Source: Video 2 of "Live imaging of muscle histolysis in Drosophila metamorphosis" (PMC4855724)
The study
The authors film abdominal muscles in living Drosophila during metamorphosis, when some larval muscles are destroyed and others are remodelled, and perturb chosen genes in muscle to test what they do in muscle fate.

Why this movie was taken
It compares a control pupa (left, control RNAi; the study's control shRNA targets Chro) with a pupa expressing AMPKα shRNA (right). AMPKα encodes a subunit of AMPK, a regulator of energy metabolism. The Mef2-GAL4 driver expresses the shRNAs in muscle. The muscles of interest are the dorsal internal oblique muscles (DIOMs) of the abdomen. MHC-tau-GFP (green) labels muscle cytoplasm; histone-mKO (magenta) labels muscle nuclei. Each frame is a maximum projection of a confocal stack of 35–40 planes, dorsal view, probably anterior to the left. Stacks were taken every 30 min at 25 °C. The printed clock gives hours:minutes after head eversion, from +1:00 to +70:00 h. Scale bar 200 µm. White arrows were added by the authors.

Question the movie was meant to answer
Does reducing AMPKα in muscle change the shape, position or fate of the DIOMs during metamorphosis, and if so, when and how?

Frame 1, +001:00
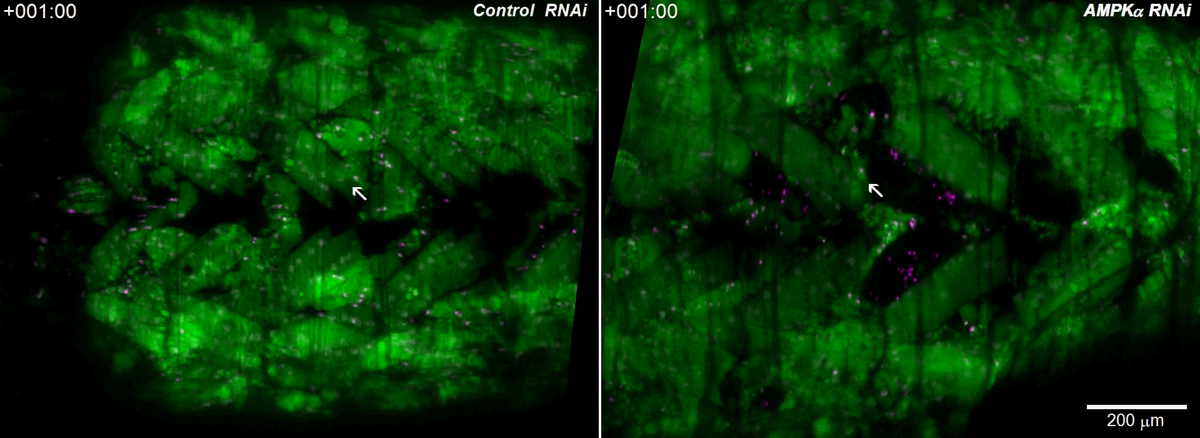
Each DIOM is a single multinucleate fibre, running obliquely between attachment sites on the body wall of an abdominal segment. From other work, metamorphosis sorts the larval abdominal muscles into two fates: the external obliques are destroyed, the medial ones by about head eversion and the lateral ones up to about 12 h later (PMC6030163), whereas the deeper DIOMs persist, thin, and later regrow as temporary muscles that degenerate soon after eclosion (PMC4785973). AMPK senses falling cellular energy (rising AMP and ADP relative to ATP) and promotes catabolism, including autophagy, so its loss in muscle could plausibly disturb this shrinkage and regrowth, or the fibres' shape and survival.

One hour after head eversion, the DIOMs of both pupae are still broad, larval-style slabs, paired in chevrons across the dorsal midline, with MHC-tau-GFP filling the cytoplasm and histone-mKO nuclei spread along them (arrows mark example DIOMs). Rounded GFP-positive bodies between fibres are probably fragments of dying muscles, perhaps partly inside phagocytes. The histone-mKO clusters lying in gaps without GFP, obvious in the AMPKα RNAi pupa, could be nuclei left by destroyed muscles or adult muscle precursors; one frame cannot decide. The wider gaps there may reflect individual timing or orientation, so no clear AMPKα-dependent defect in DIOM shape can yet be claimed.

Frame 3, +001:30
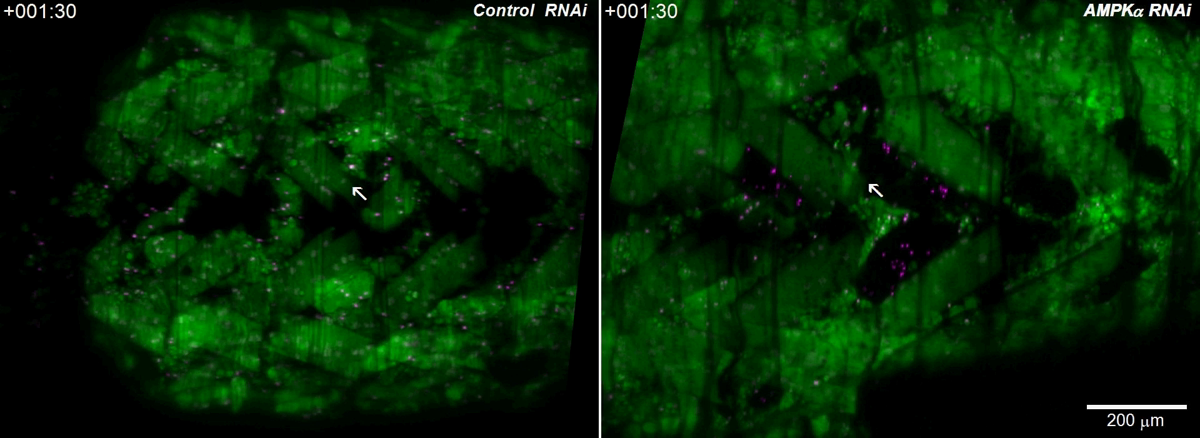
The doomed larval muscles are still breaking up while the DIOMs hold together. In the control, the muscle mass just posterior and medial to the arrowed DIOM has collapsed into a compact, rounded, MHC-tau-GFP-positive body with condensed-looking nuclei beside it, and the edges of the next DIOM back stand out more clearly. This fits histolysis, in which a fibre loses its attachments and fragments; haemocytes probably take up the pieces, but they are unlabelled here. The control's new gaps favour individual timing over AMPKα loss as the reason the knockdown's gaps looked wider.

In the AMPKα RNAi pupa, the DIOMs keep their straight edges and breadth, while rounded bodies beside them rearrange. The histone-mKO nuclei in the GFP-poor gaps shift only slightly and stay grouped. That weakly favours resident cells, perhaps adult muscle precursors, over drifting debris. The darker lateral edge may reflect a change in depth or pose, so no AMPKα-dependent DIOM defect is visible yet.

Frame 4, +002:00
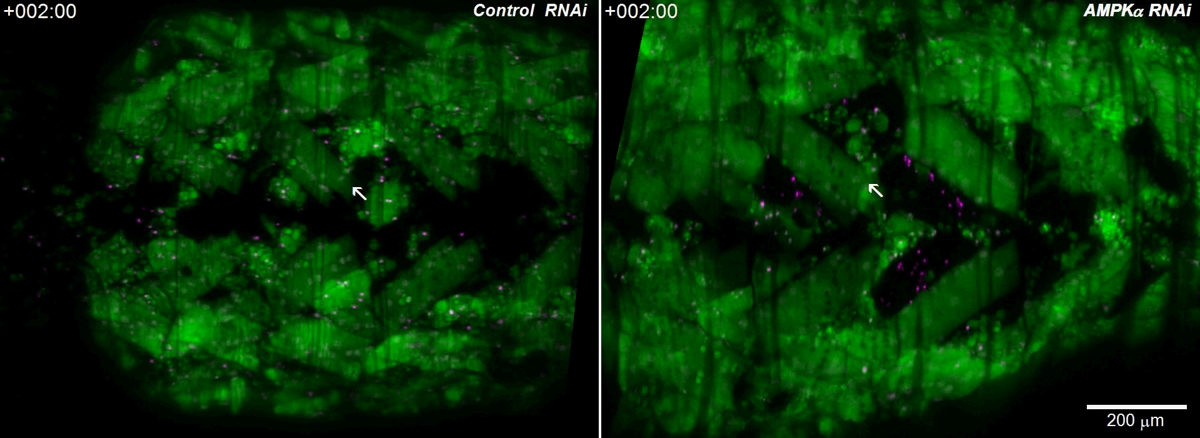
Histolysis now shows in the spaces between DIOMs in both pupae. In the control, elongated remnants along the dorsal midline have rounded up or left it, opening a wider MHC-tau-GFP-free strip, while a large rounded mass persists next to the arrowed DIOM. In the AMPKα RNAi pupa, muscle scraps in the triangular gap lateral and posterior to the arrowed DIOM round up into distinct globules, and the irregular muscle material at the midline becomes lumpy but still hangs together. Dying fibres therefore still fragment with the AMPKα shRNA present. The globules probably drift in haemolymph or are carried by phagocytes.

The knockdown DIOMs remain straight-edged and broad. Its GFP-poor histone-mKO nuclei stay grouped beside them while the debris rearranges, strengthening the case for resident cells, perhaps Mef2-expressing myoblasts that do not yet make MHC. The lateral tissue is bright again, so its earlier darkness was indeed pose or depth. No AMPKα-dependent DIOM defect is visible yet.

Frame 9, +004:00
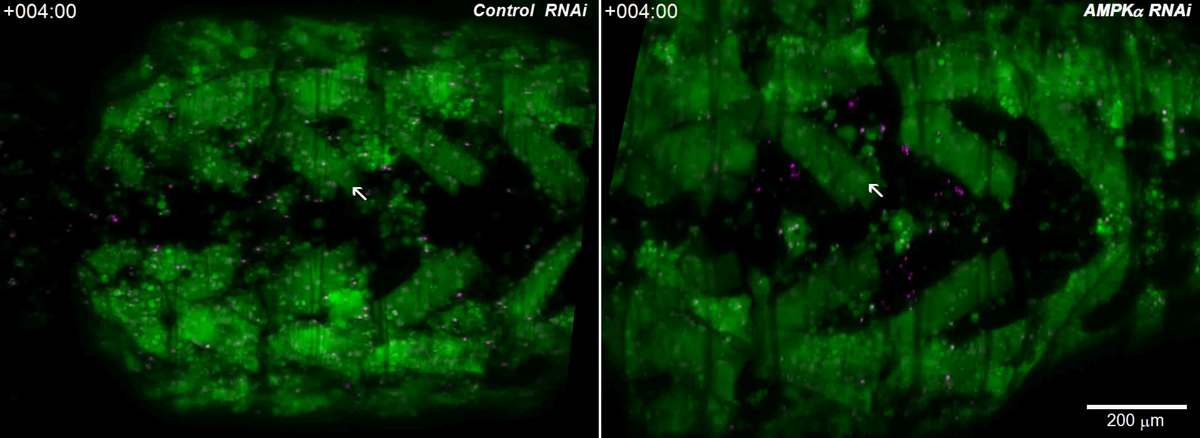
Histolysis has moved from whole rounded muscles to small fragments that disperse. In the control, the compact mass beside the arrowed DIOM resolves into a cluster of MHC-tau-GFP-positive globules by about +3:00, then loosens and spreads. The bright mass at that DIOM's other edge follows the same course, and the midline remnants have largely gone by +4:00. A bright mass across the midline only becomes ragged, so dying fibres fragment asynchronously, probably each after its own detachment and cytoskeletal collapse. Haemolymph flow and haemocytes could both scatter the pieces.

In the AMPKα RNAi pupa, muscle covering the gaps around the more posterior DIOMs also disappears, leaving those fibres better isolated, so clearance does not visibly stall. Many GFP-poor histone-mKO nuclei there have scattered or thinned out, notably across the midline from the arrowed DIOM. This weakens my resident-myoblast reading; some may be nuclei from dead muscle or mobile cells. DIOMs in both pupae remain broad and in place, with no clear AMPKα-dependent difference.

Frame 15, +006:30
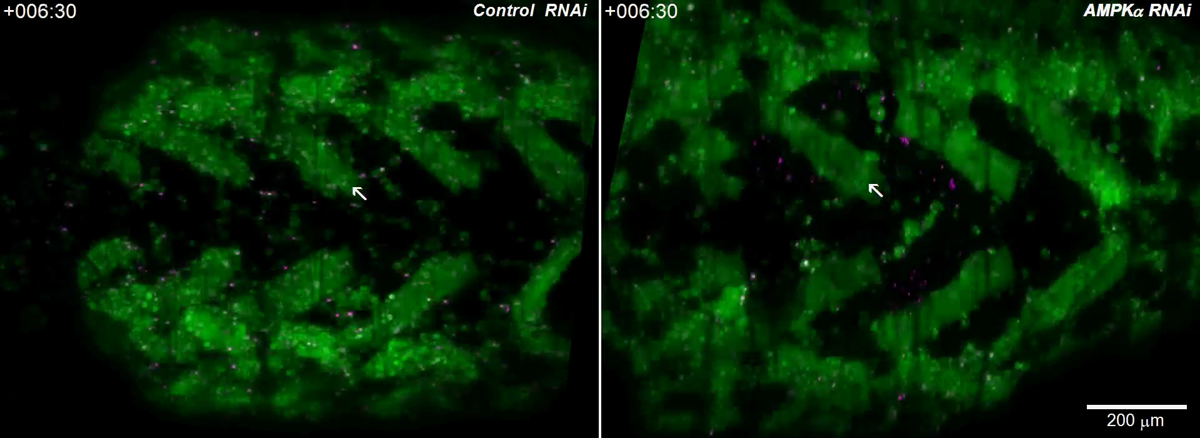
Histolysis is now mostly clearing debris, which leaves the DIOMs as the main intact fibres along the dorsal midline. In the control, the compact mass across the midline from the arrowed DIOM stays coherent until about +4:30. It then splits into MHC-tau-GFP-positive globules and has largely dispersed by +6:30, so even this late-dying muscle takes only about two hours to come apart. The midline cluster strings out by +5:00 and thins to scattered bodies, consistent with haemolymph flow or transport by phagocytes.

In the AMPKα RNAi pupa, gaps likewise open and widen between DIOMs and in the more lateral muscle sheet, so AMPKα knockdown does not visibly block histolysis. One midline cluster stretches into a row of globules that persists, perhaps held against a surface. A few GFP-poor histone-mKO nuclei keep their places in the gaps, so at least some may be resident cells after all. DIOMs in both pupae hold their position and breadth; no clear AMPKα-dependent defect has appeared.

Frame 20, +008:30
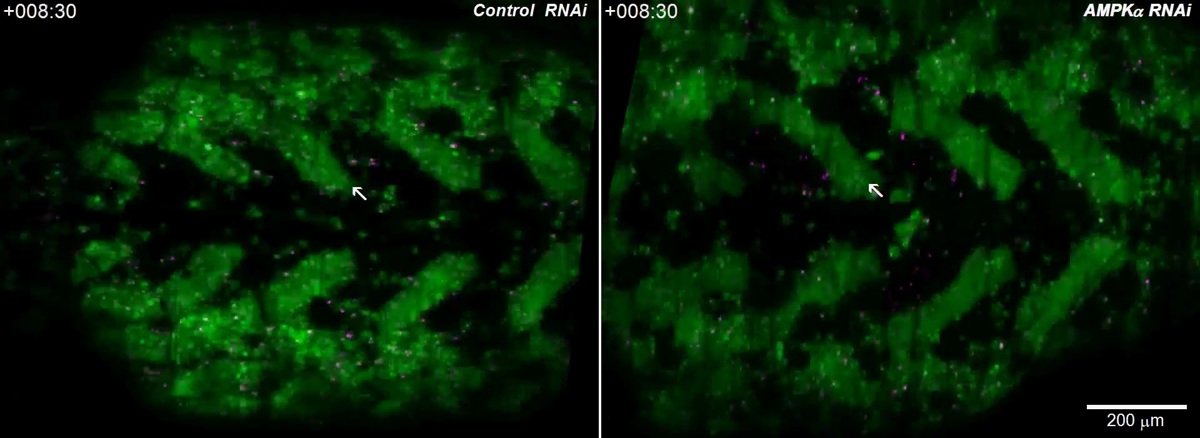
Histolysis is reaching its last stubborn remnants. In the AMPKα RNAi pupa, the bright MHC-tau-GFP mass that capped the medial end of the most posterior DIOM and nearly bridged the midline loosens into globules by about +7:30. It has mostly dispersed by +8:30, leaving a clean DIOM end beneath. This late remnant comes apart in about two hours, like the control's, so AMPKα knockdown does not visibly slow fragmentation.

The midline row of globules there gathers into a compact clump instead of staying strung out, so my idea that it was held against a surface weakens; the pieces probably adhere to one another or to unlabelled phagocytes. An elongated GFP-poor histone-mKO nucleus beside the neighbouring DIOM stays put throughout, supporting a resident cell, though not its identity.

In the control, debris keeps thinning and the DIOMs stand further apart from surrounding muscle. DIOMs in both pupae keep their position and broad shape, so their own remodelling is not yet obvious.

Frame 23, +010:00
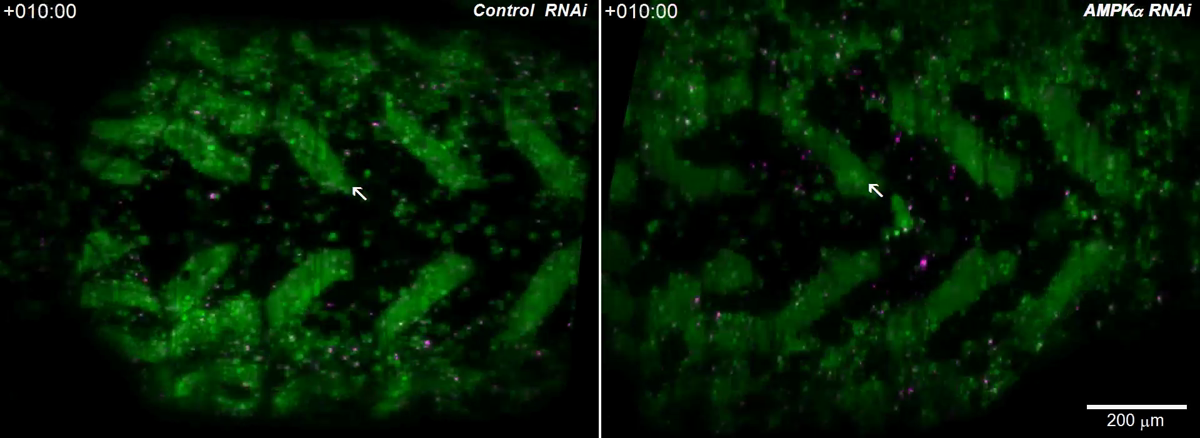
Histolysis is now breaking up the muscle sheet lateral to and between the DIOMs, releasing its pieces into the body cavity. In the control, muscle joining neighbouring DIOMs gives way, so the arrowed fibre and the two behind it stand out as separate oblique bars. Small MHC-tau-GFP-positive globules meanwhile become more widely scattered across the midline, so debris is spreading faster than it is removed, probably by haemolymph flow and phagocyte transport.

The AMPKα RNAi pupa does the same: its anterior DIOMs separate from adjoining muscle, the lateral sheet turns granular, and globules enter gaps that were nearly empty at +8:30. Its midline clump compacts and shrinks but stays in place, which fits adhesion or slow uptake. The elongated GFP-poor nucleus still has not moved, unlike the debris around it.

Knockdown DIOMs look dimmer, but so does the surrounding tissue, so this may be depth or bleaching rather than MHC-reporter loss. DIOM breadth and position still match the control.

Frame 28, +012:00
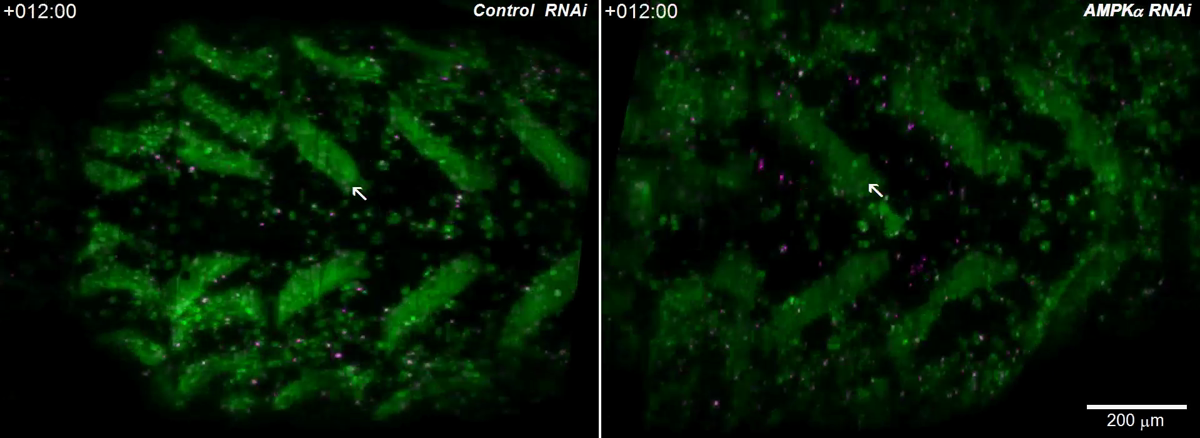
Histolysis now strips away the lateral muscle layer, and the control's surviving fibres begin to change shape. Between about +11:00 and +12:00 the control's granular lateral sheet breaks up, leaving separate oblique fibres there and at the anterior end; these probably lay hidden beneath or beside dying muscle. MHC-tau-GFP-positive globules still fill the body cavity, so removal lags behind release.

Several control DIOMs lose their blunt, slab-like outline, with more curved edges and more rounded or tapered ends. This may be the start of their own remodelling, through altered attachments or loss of tension, although a small change in pose could contribute.

The AMPKα RNAi pupa keeps more hazy, granular lateral material, but its posterior DIOMs also look narrower and less straight-edged. The midline clump shifts toward the arrowed DIOM's end and loosens into globules, so its adhesion was temporary. The GFP-poor nuclei have rearranged enough that I can no longer confidently follow the elongated one. Any difference between genotypes could still be timing or depth.

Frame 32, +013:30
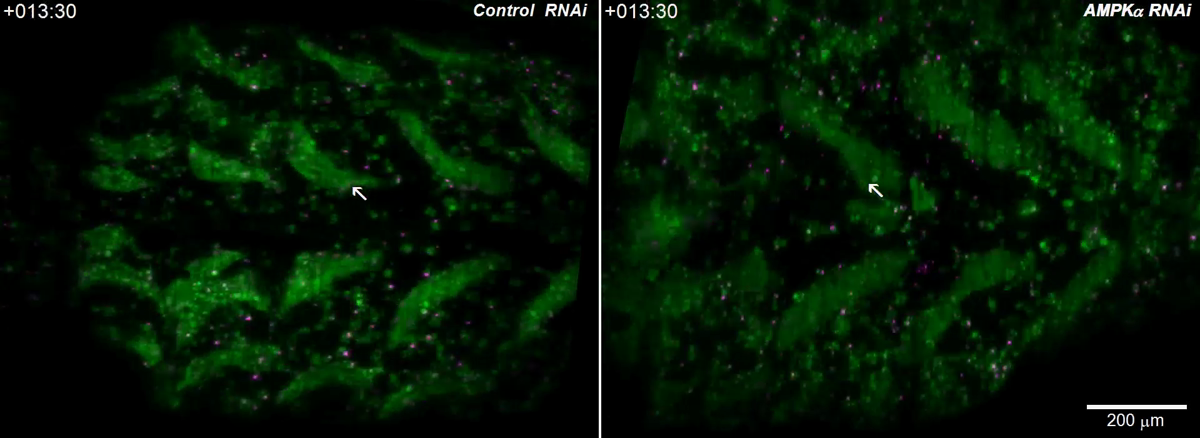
The control DIOMs are now reshaping while still intact. The arrowed fibre loses its blunt medial end: it tapers by +13:00, then bends and draws out a thin posterior tail by +13:30. Its partner across the midline becomes broad anteriorly and pointed posteriorly, and the DIOM behind it curves too. Mirror-image change on both sides makes pose an unlikely cause, strengthening my remodelling reading. Probably the ends are still anchored while attachments shift or lose tension as the epidermis and myofibrils reorganise; none of these is labelled.

In the AMPKα RNAi pupa, the DIOMs stay broader and straighter. The arrowed one keeps a broad, club-like medial end and a thinner lateral part, and a rounded MHC-tau-GFP body begins to separate from beneath that end. This could be delayed remodelling, but two other control pupae from the same study still have straight DIOMs at this age, so it lies within normal variation.

Histolysis continues: the control fibre anterior and lateral to the arrowed DIOM crumbles into MHC-tau-GFP-positive granules, so not every fibre I called surviving at +12:00 was a survivor. The knockdown's midline clump keeps rearranging beside the arrowed DIOM.

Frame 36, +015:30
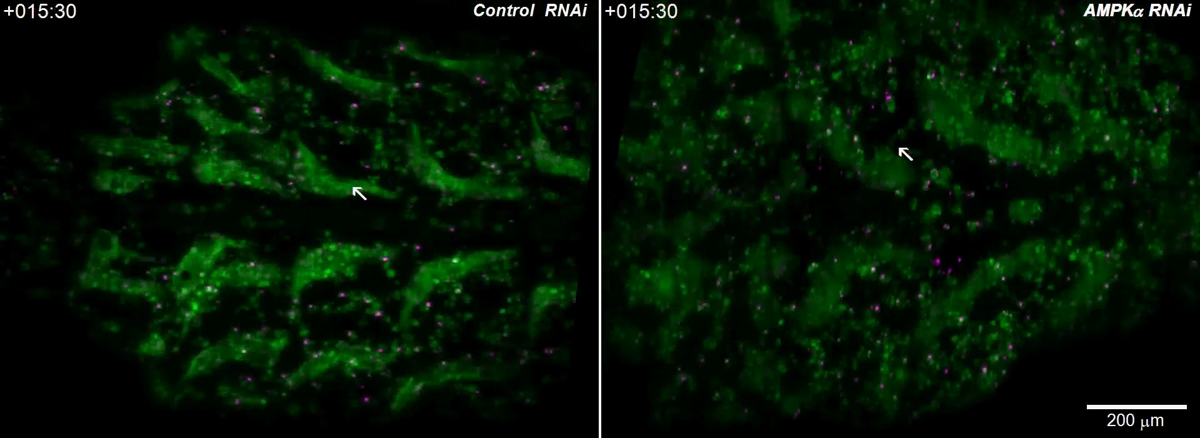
The control DIOMs are bowing into crescents while staying whole. The arrowed fibre, its partner across the midline and the DIOMs behind them keep narrow, fixed-looking lateral and posterior ends, while their middles bulge toward the midline around a hollow on the posterolateral side. By +15:30 the arrowed fibre has two thin horns and a thicker middle. That supports my earlier idea of anchored ends with altered tension. Probably the fibre has gone slack as its myofibrils are dismantled, or unlabelled tissue such as fat body pushes into the hollow.

In the AMPKα RNAi pupa, the arrowed DIOM and its partner start to bow around +15:00 to +15:30, about two hours after this control. Two other control pupae from the same study bow only at about +18 to +24 h, so this lag cannot be put down to AMPKα loss; the first step of remodelling occurs at a normal age. The knockdown DIOM edges blur and dim, but greater depth could cause this, so fibre breakdown is not shown.

Debris now clears from the control's midline strip, while in the knockdown rounded MHC-tau-GFP-positive bodies from the old clump still move along it, ending further posterior.

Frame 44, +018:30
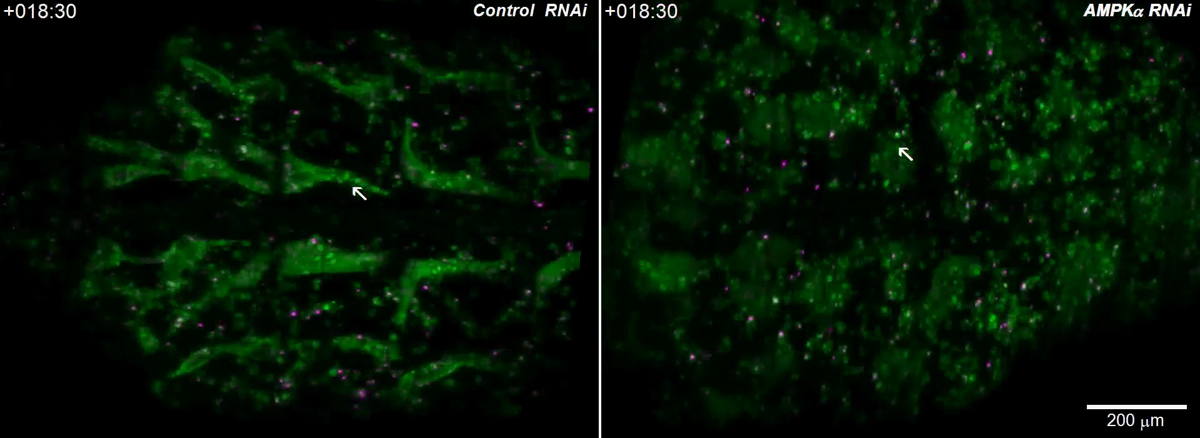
The two genotypes now diverge: control DIOMs stay elongated while AMPKα RNAi DIOMs lose their length. In the control, the arrowed fibre's lateral horn shortens, turning the crescent into an anterior wedge with a long posterior tail. Its partner across the midline becomes a straight-edged wedge, while the DIOM behind keeps its bent form. Some fibres therefore straighten again, so slackness was at most temporary; probably attachments resettle and tension returns.

In the knockdown, the DIOM behind the arrow draws its anterior part into a rounded body by about +17:00, separates from its posterior part by +17:30, and that part then fades into granules. Its counterpart across the midline also shortens and rounds, and the arrowed DIOM's medial end fades to a dim patch. These fibres are rounding rather than simply bowing, probably through detachment or failing cytoskeletal integrity. In two other control pupae from the same study, DIOMs are still whole and elongated at this age, so rounding is not an ordinary step. Blur from depth could exaggerate it, and death is not shown. MHC-tau-GFP-positive globules spread into the knockdown's midline, while the control's stays clear.

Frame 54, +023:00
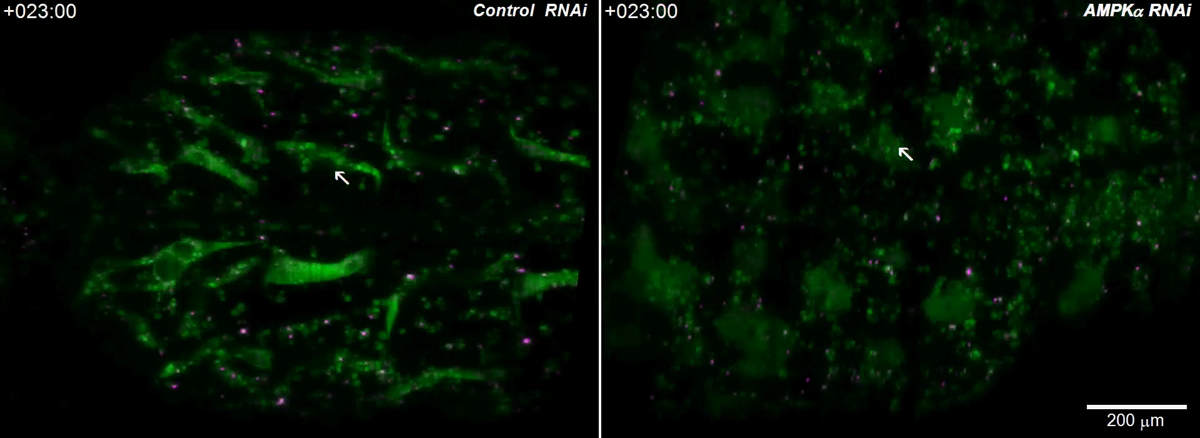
The control DIOMs are thinning unevenly, and some parts dwindle to strands. The arrowed fibre becomes beaded, nearly parts in its middle by +22:00, and is a thin curved strand by +23:00. In the next segment back, the bent DIOMs on both sides keep a bright lateral spindle while their posterior arms fade: the one behind the arrowed fibre's partner is faint from about +21:00, its opposite number from about +22:30. A thin strand still joins spindle to posterior end on both sides at +22:30 and is patchy at +23:00. The arms are therefore probably being dismantled or sinking out of the imaged depth, not snapping off. The partner itself stays thick, develops transverse stripes and bows again. These may be folds from shortening; they look too widely spaced for sarcomeres.

In the AMPKα RNAi pupa, rounded, diffuse bodies persist in segmental pairs amid MHC-tau-GFP-positive globules, and one dim body remains near the arrow. This supports rounding of surviving DIOMs over wholesale destruction, probably because they cannot keep both ends anchored or maintain an elongated cytoskeleton. Depth blur may have exaggerated the earlier losses.

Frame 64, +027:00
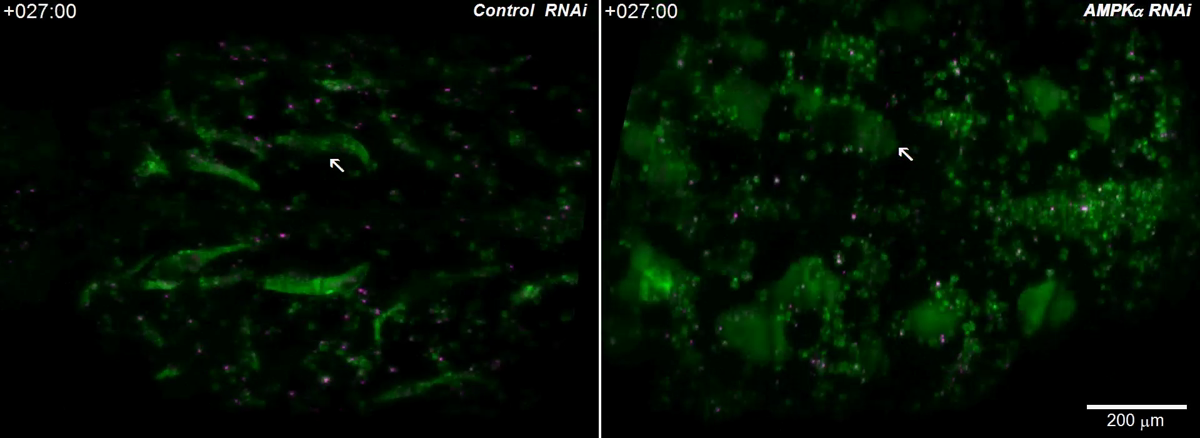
The control DIOMs are consolidating into slimmer, smooth-edged spindles, while most AMPKα RNAi fibres stay rounded. In the control, the arrowed fibre loses its beading and becomes a continuous, tapered crescent by about +25:30. It therefore survived its near-parting at +22:00, and I overstated that loss. Its partner narrows and its transverse stripes fade, so they were probably temporary folds. This fits orderly atrophy, with cytoplasm and myofibrils removed while the fibre stays elongated and probably anchored. Debris around these fibres thins.

In the knockdown, most broad bodies hold their segmental places, and the most posterior one gains a sharp edge and an internal cleft, perhaps a fold or two overlapping pieces. The body just behind the arrow, however, shrinks from +25:00 and leaves only MHC-tau-GFP-positive granules by +27:00. Rounding may thus end in breakdown for some fibres, although movement out of depth remains possible. The posterior midline granules draw into a narrower strip, probably debris or debris-filled phagocytes collecting along the unlabelled heart.

